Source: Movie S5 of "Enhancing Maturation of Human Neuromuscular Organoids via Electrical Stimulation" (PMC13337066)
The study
The authors grow organoids from human iPSC-derived neuromesodermal progenitors. Each organoid self-organises into a spinal cord neural region and a skeletal muscle region. Some are trained with electrical pulse stimulation (EPS) and compared with non-paced controls.

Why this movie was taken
It is one of several filming the response to pulses at different ages, with or without training. It is labelled "Day 40 Early-stage EPS-NMO": trained from day 30 to day 40 (0.5 Hz, 10 V, 10 ms bipolar pulses, 30 min every other day). The line is most likely WTC-11 with mEGFP-tagged titin, but no fluorescence appears to be shown; this looks like a transmitted-light view. Single panel with black bands above and below; two organoids, both partly cut off by the frame. Which region is neural or muscle is not labelled. The text "Electrical pulse stimulation 1Hz, 10V, 10ms" is absent in the first frame and present in the last. No clock or frame interval is given; many frames are duplicates. The scale bar is partly cut off and seems to read 1 mm.

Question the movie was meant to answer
Do these organoids move before or during the pulses, and if so, where and with what timing?

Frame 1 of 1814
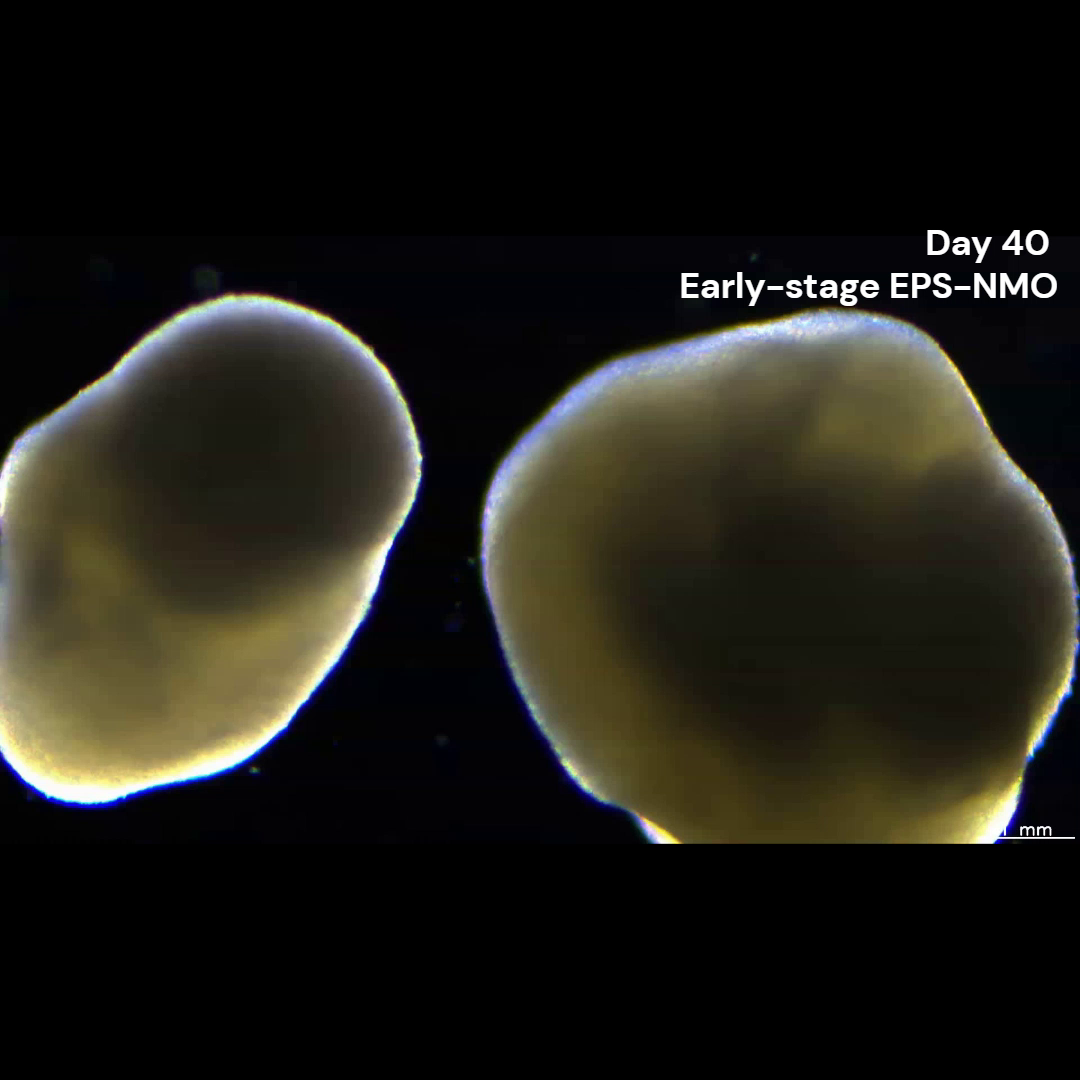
Each of these two human neuromuscular organoids grew from neuromesodermal progenitors, bipotent cells that yield both spinal cord neurons and skeletal muscle, so nerve and target muscle develop together in one tissue. In such organoids, motor neurons can send axons into the muscle and release acetylcholine at neuromuscular junctions; the muscle fibres then depolarise, release calcium from the sarcoplasmic reticulum and shorten their sarcomeres. A field pulse can enter this chain at two points, by firing motor axons or by depolarising muscle fibres directly, so movement alone would not prove that the junctions work. These organoids were trained from day 30 to day 40, and the test is whether their muscle now contracts spontaneously or in step with pulses.

No pulse label is displayed yet, so this is probably the unstimulated baseline. Both organoids look compact with smooth, continuous margins, and each has a dense, light-blocking mass beside more translucent tissue; in the smaller one the mass fills one rounded lobe. That split could reflect separate neural and muscle regions, but thickness or a poorly nourished core would also darken tissue, so I would not assign identities. One still frame cannot show whether the muscle is quiet or already twitching; displacement of these margins and internal boundaries will be the readout.

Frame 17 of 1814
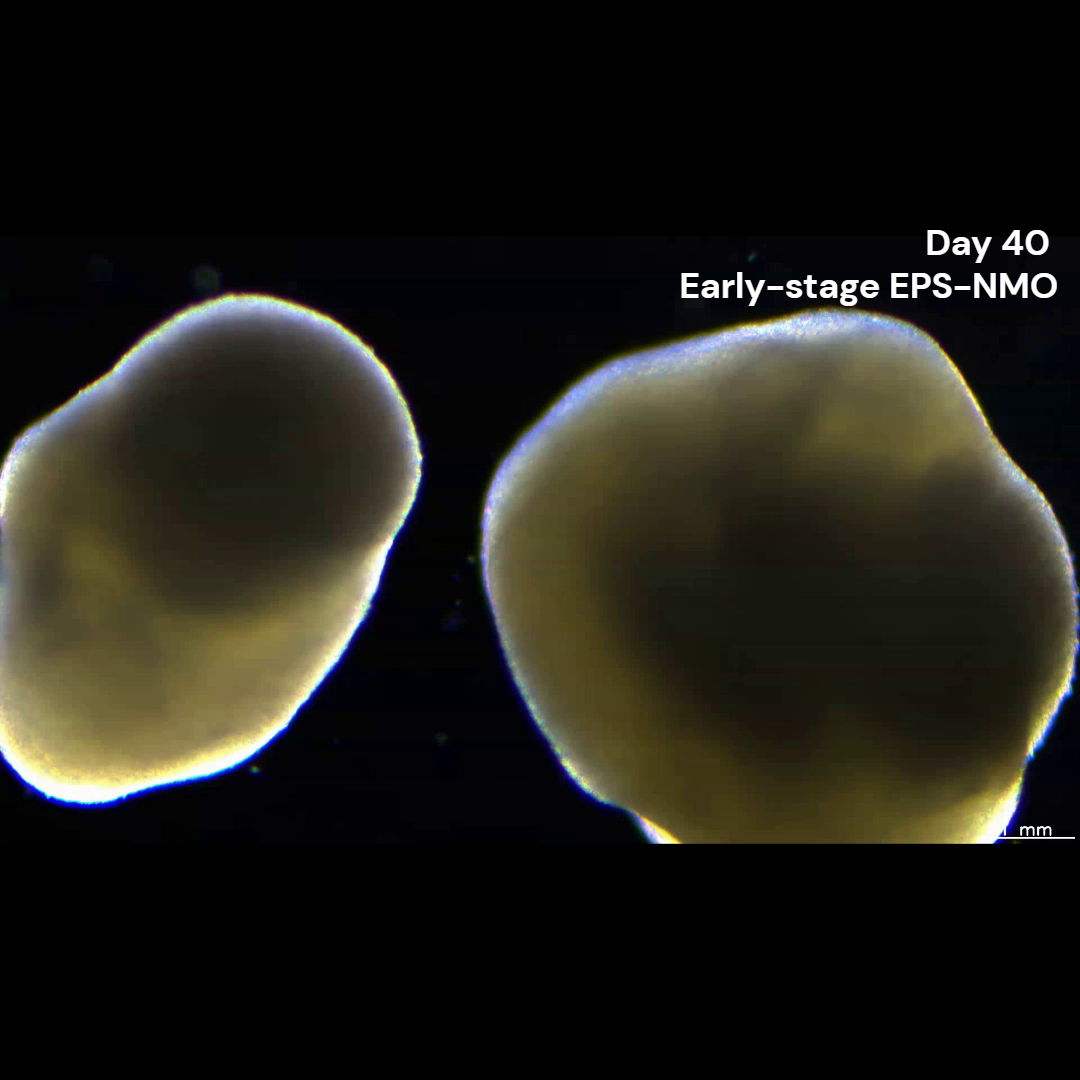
Neither organoid contracts visibly over this stretch: the outer margins, the boundaries of the dense masses and the pale patch near the larger organoid's edge all stay in place, and the small brightness differences inside the tissue are no larger than flicker between neighbouring frames. With no pulse label displayed yet, the muscle seems to be mechanically at rest without stimulation, at least at this magnification.

That rest does not show that the muscle is immature or lacks innervation. Spontaneous twitching needs motor neurons or muscle fibres to fire by themselves, and in developing neuromuscular tissue such firing often comes in bursts separated by silence. Sixteen frame steps, some of them duplicates, may simply fall within a pause. Weak or unsynchronised shortening of a few fibres deep in this thick tissue could also fail to move its surface.

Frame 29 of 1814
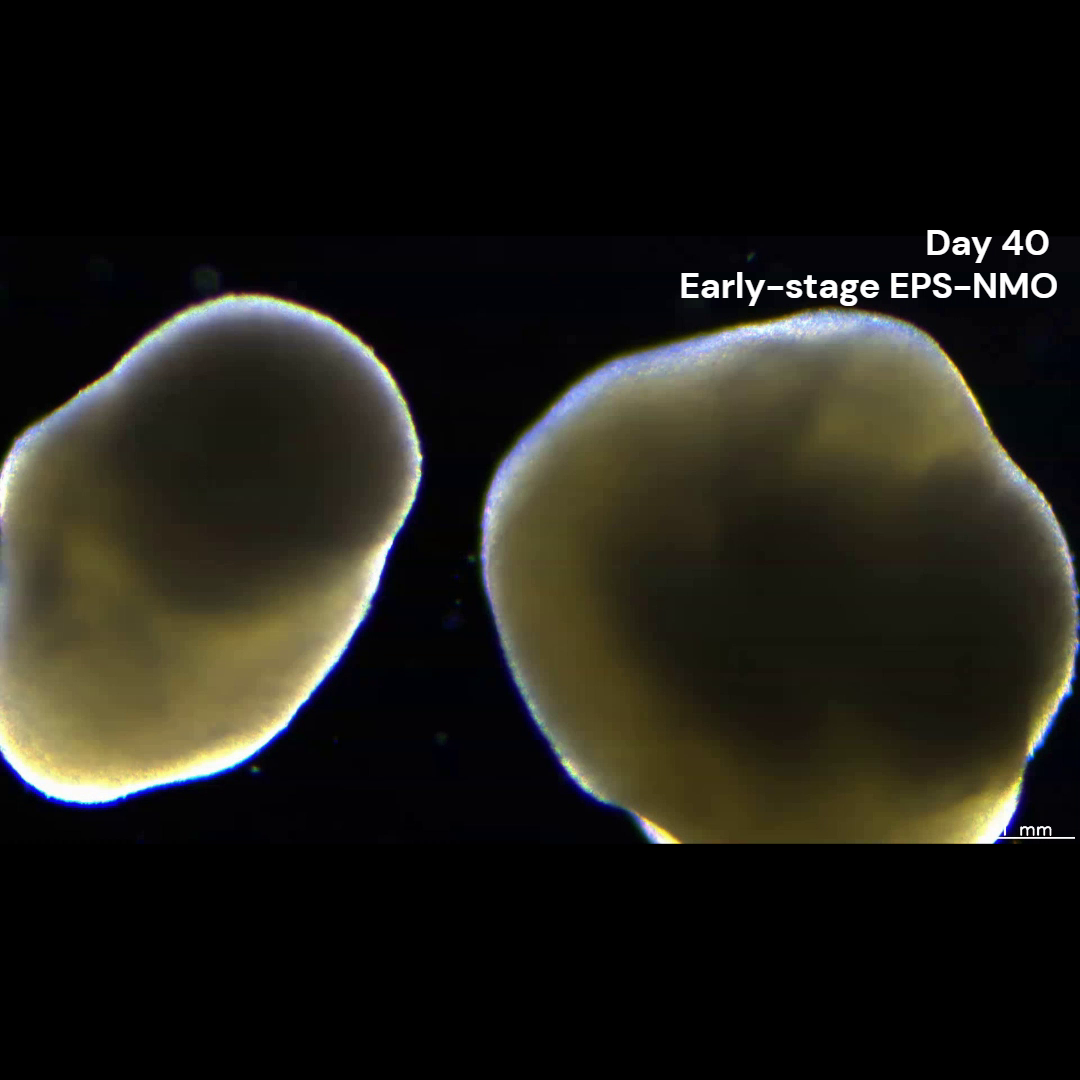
The muscle in both organoids still shows no visible contraction, and no pulse label has appeared: the margins, the edges of the dense masses and the pale patch in the larger organoid all hold their positions. The resting stretch is therefore a little longer, but it is still too short to separate muscle that never fires on its own from muscle pausing between bursts.

The unchanged shape also argues against a slow, sustained shortening building up across either organoid, since that would gradually draw in a margin or shift an internal boundary. A brief twitch is harder to exclude, because fibres that shorten and relax fully between the sampled moments would leave the tissue where it started.

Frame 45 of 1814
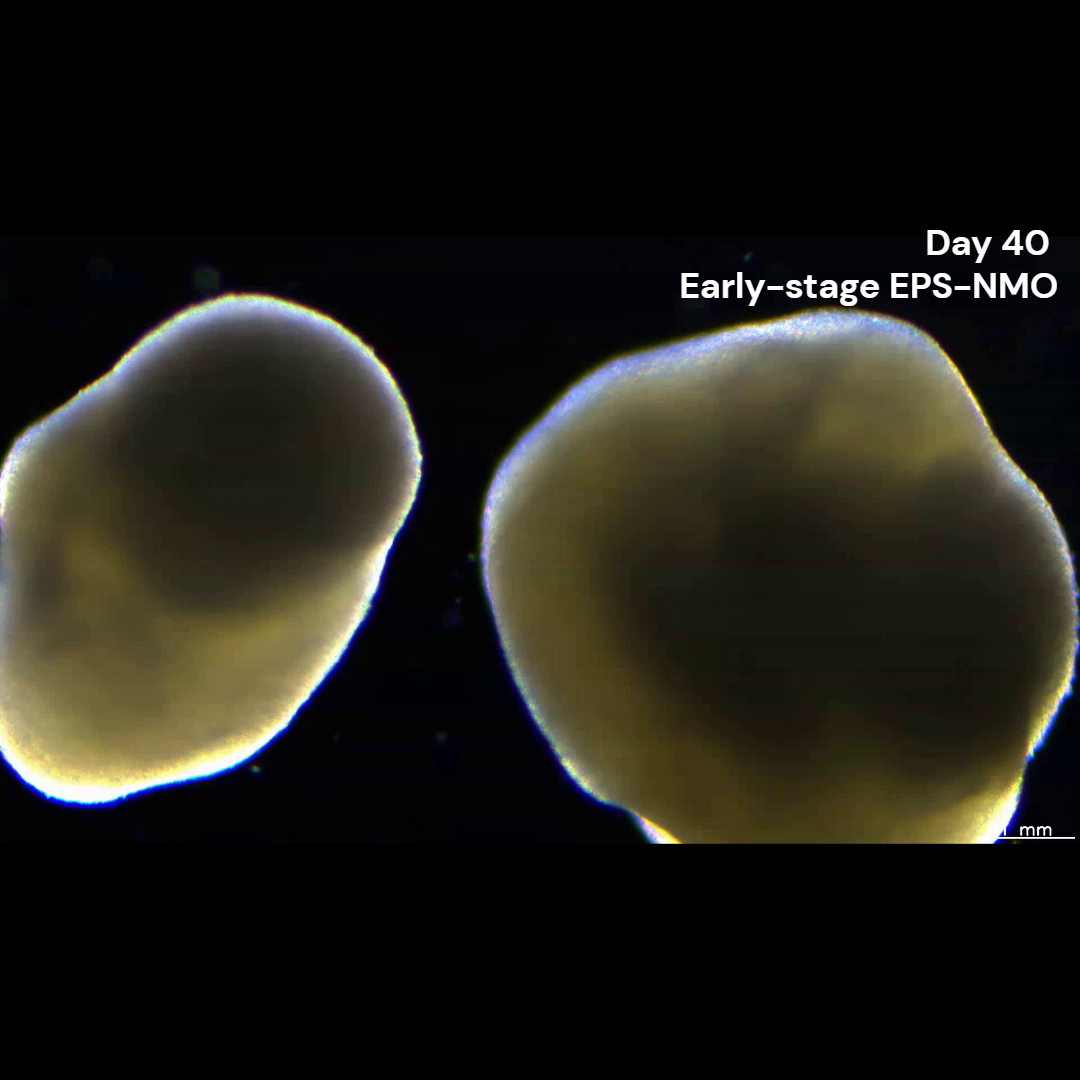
Neither organoid's muscle contracts visibly in this interval, and no pulse label is displayed yet, so the apparent resting state continues. In the smaller organoid, the border between the dense mass and the translucent tissue keeps its position and curve, and the nearby outer margin neither draws in nor springs back. If fibres in either part were shortening together, they should tug on that shared border, so any activity here is too weak, too deep or too poorly synchronised to move it.

The sampled baseline still covers only about the first 2% of the movie, so it cannot show whether training has left this muscle without spontaneous firing. It does provide a steady reference: if a margin or internal border later jumps repeatedly in step with the 1 Hz pulses, evoked contraction would be a much better explanation than drift or ongoing spontaneous twitching.

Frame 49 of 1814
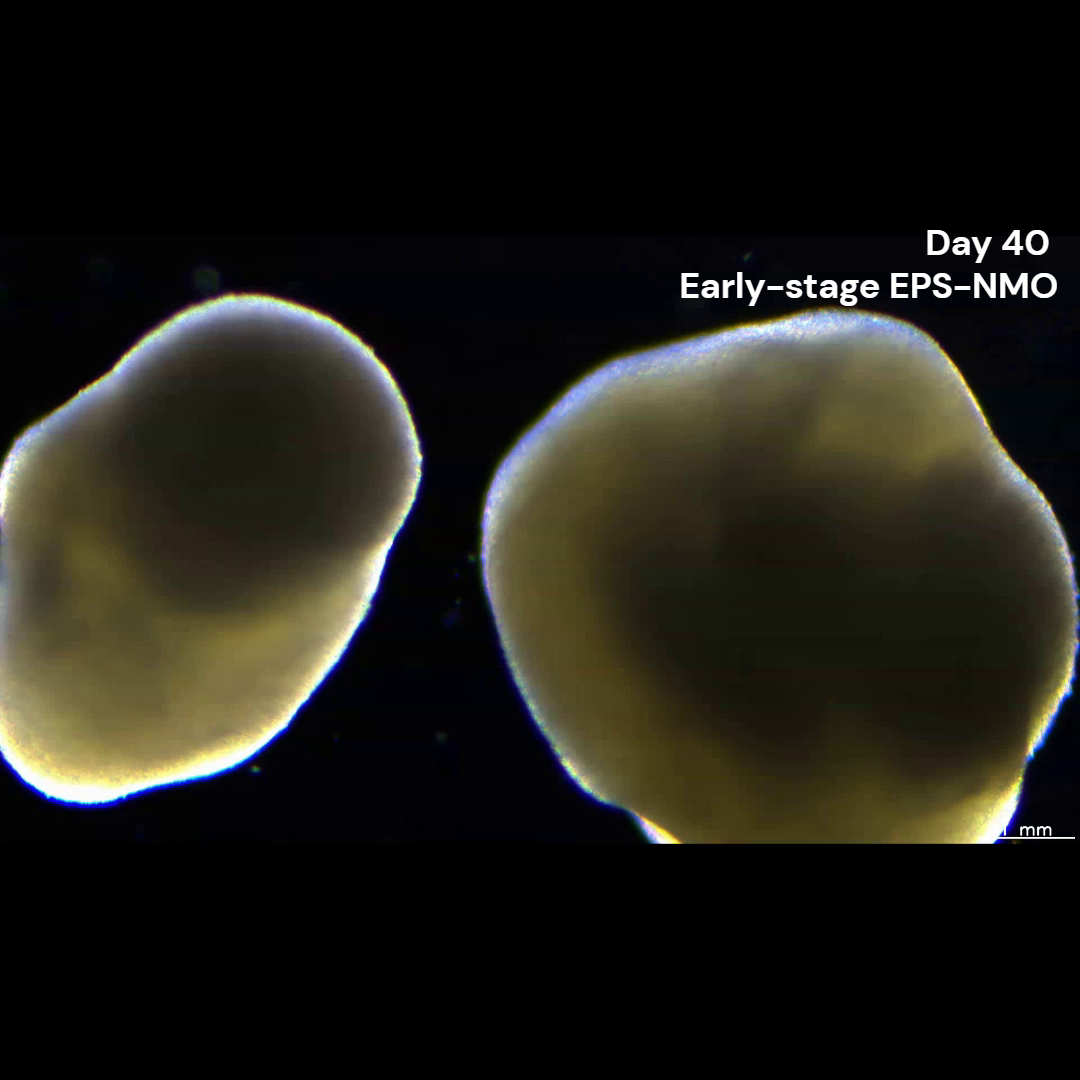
Neither organoid's muscle contracts visibly over these four frames, and no pulse label is displayed yet, so the tissue still looks mechanically at rest. The facing margins of the two organoids keep their shape and the gap between them stays constant, which means neither body is being tugged or rocked, as a strong twitch elsewhere in a free organoid could do even if the fibres lay far from this edge.

Immature skeletal muscle generally relaxes slowly because its calcium reuptake is still developing, so closely spaced frames have a fair chance of catching a twitch in progress. Without a frame interval, though, I cannot say how much time this covers, and it adds little to the case for or against spontaneous firing.

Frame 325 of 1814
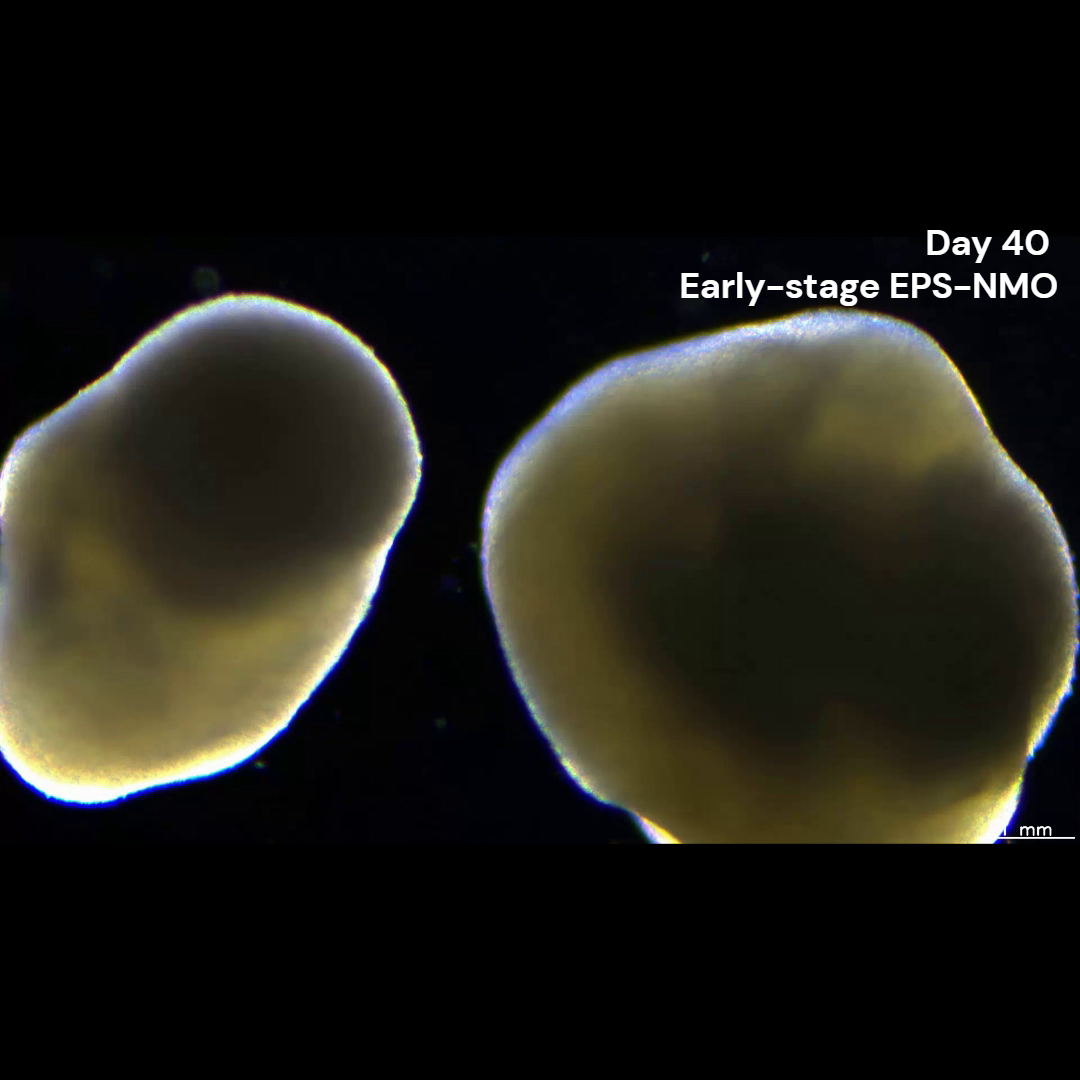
Neither organoid's muscle contracts visibly in this much longer stretch, and no pulse label has appeared, so the resting state now reaches about 18% of the way into the movie. In the smaller organoid, the neck between the dense lobe and the translucent tissue keeps its curve, and the lobe's facing edge stays put. The larger organoid holds its facing margin and its far flank too. No margin departs from its resting position by more than about 5 µm, roughly half a percent of the smaller organoid's width, and no rhythm appears. The dense lobe looks slightly lighter, but with no accompanying change of shape this is better explained by exposure or compression than by shortening fibres.

This strengthens the case that the trained muscle has little coordinated spontaneous activity strong enough to deform the tissue: the margins were followed closely through the interval, so even a brief surface-moving twitch would probably have shown. Movement alone still cannot tell silent neurons from weak transmission or immature muscle, because neurons may fire without driving enough fibres together.

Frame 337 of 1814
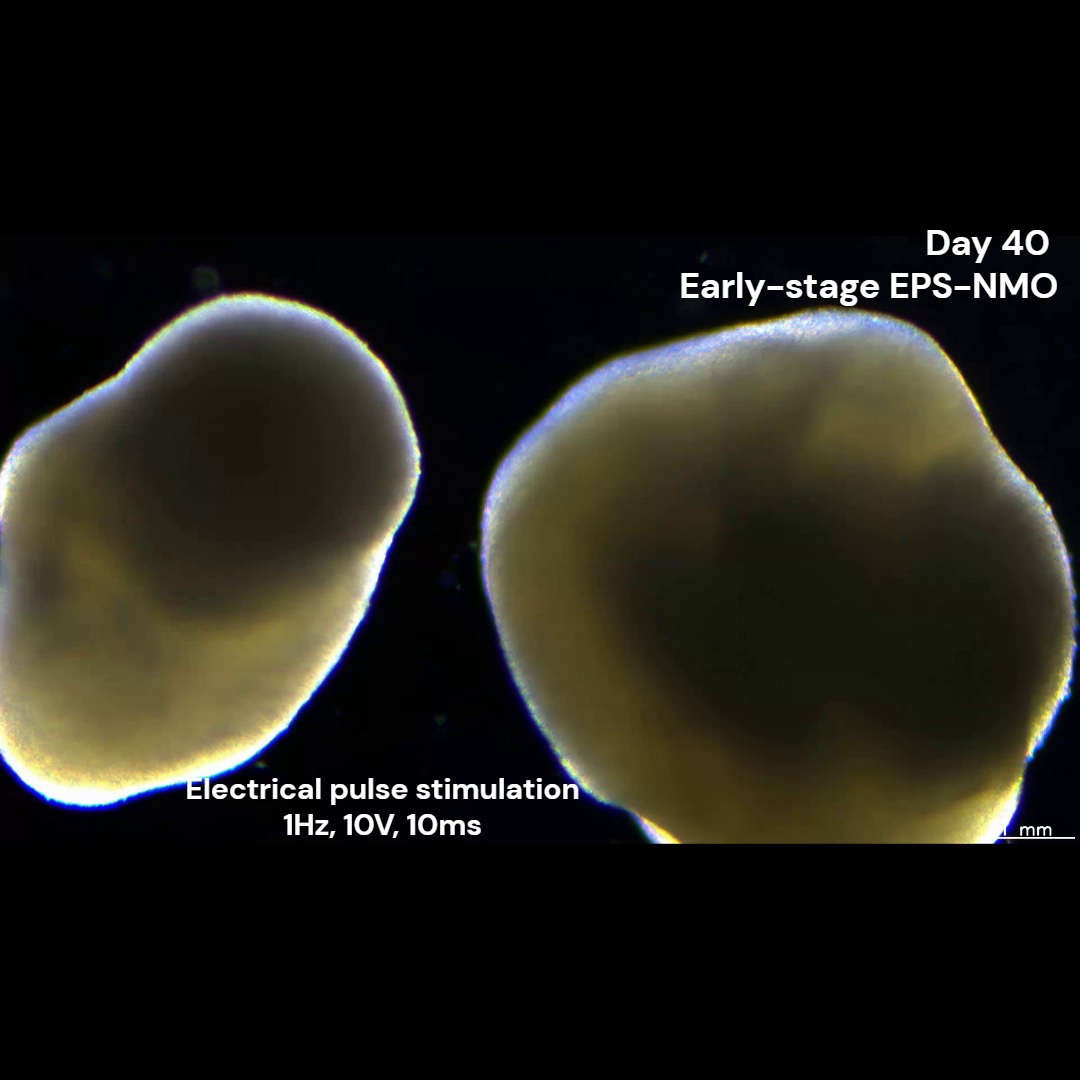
Muscle in both organoids begins its first visible contraction just after the pulse label appears. The outlines hold when the label comes on; within a few frames the smaller organoid's neck on the flank away from its neighbour pinches in by about 75 µm, the lobe's facing edge draws in a little, the internal border shifts toward the translucent part, and the translucent end is pushed outward by about 20 µm. The larger organoid's facing margin barely shifts, but its far flank retracts by 20–30 µm over the same frames. The two bodies deform in different places and directions, so drift of the whole field is a poor explanation; local shortening inside each fits better.

The likely sequence is depolarisation, calcium release and sarcomere shortening in enough fibres to deform the tissue. Two separate organoids starting together, after a long quiet baseline and right after the label, point to a shared trigger, most simply the first pulse, rather than chance spontaneous twitches. A passive jolt from the stimulator is not yet excluded; relaxation and repetition at 1 Hz would be the test. The site of shortening does not reveal which region is muscle, nor whether the nerve or the fibres were excited first.

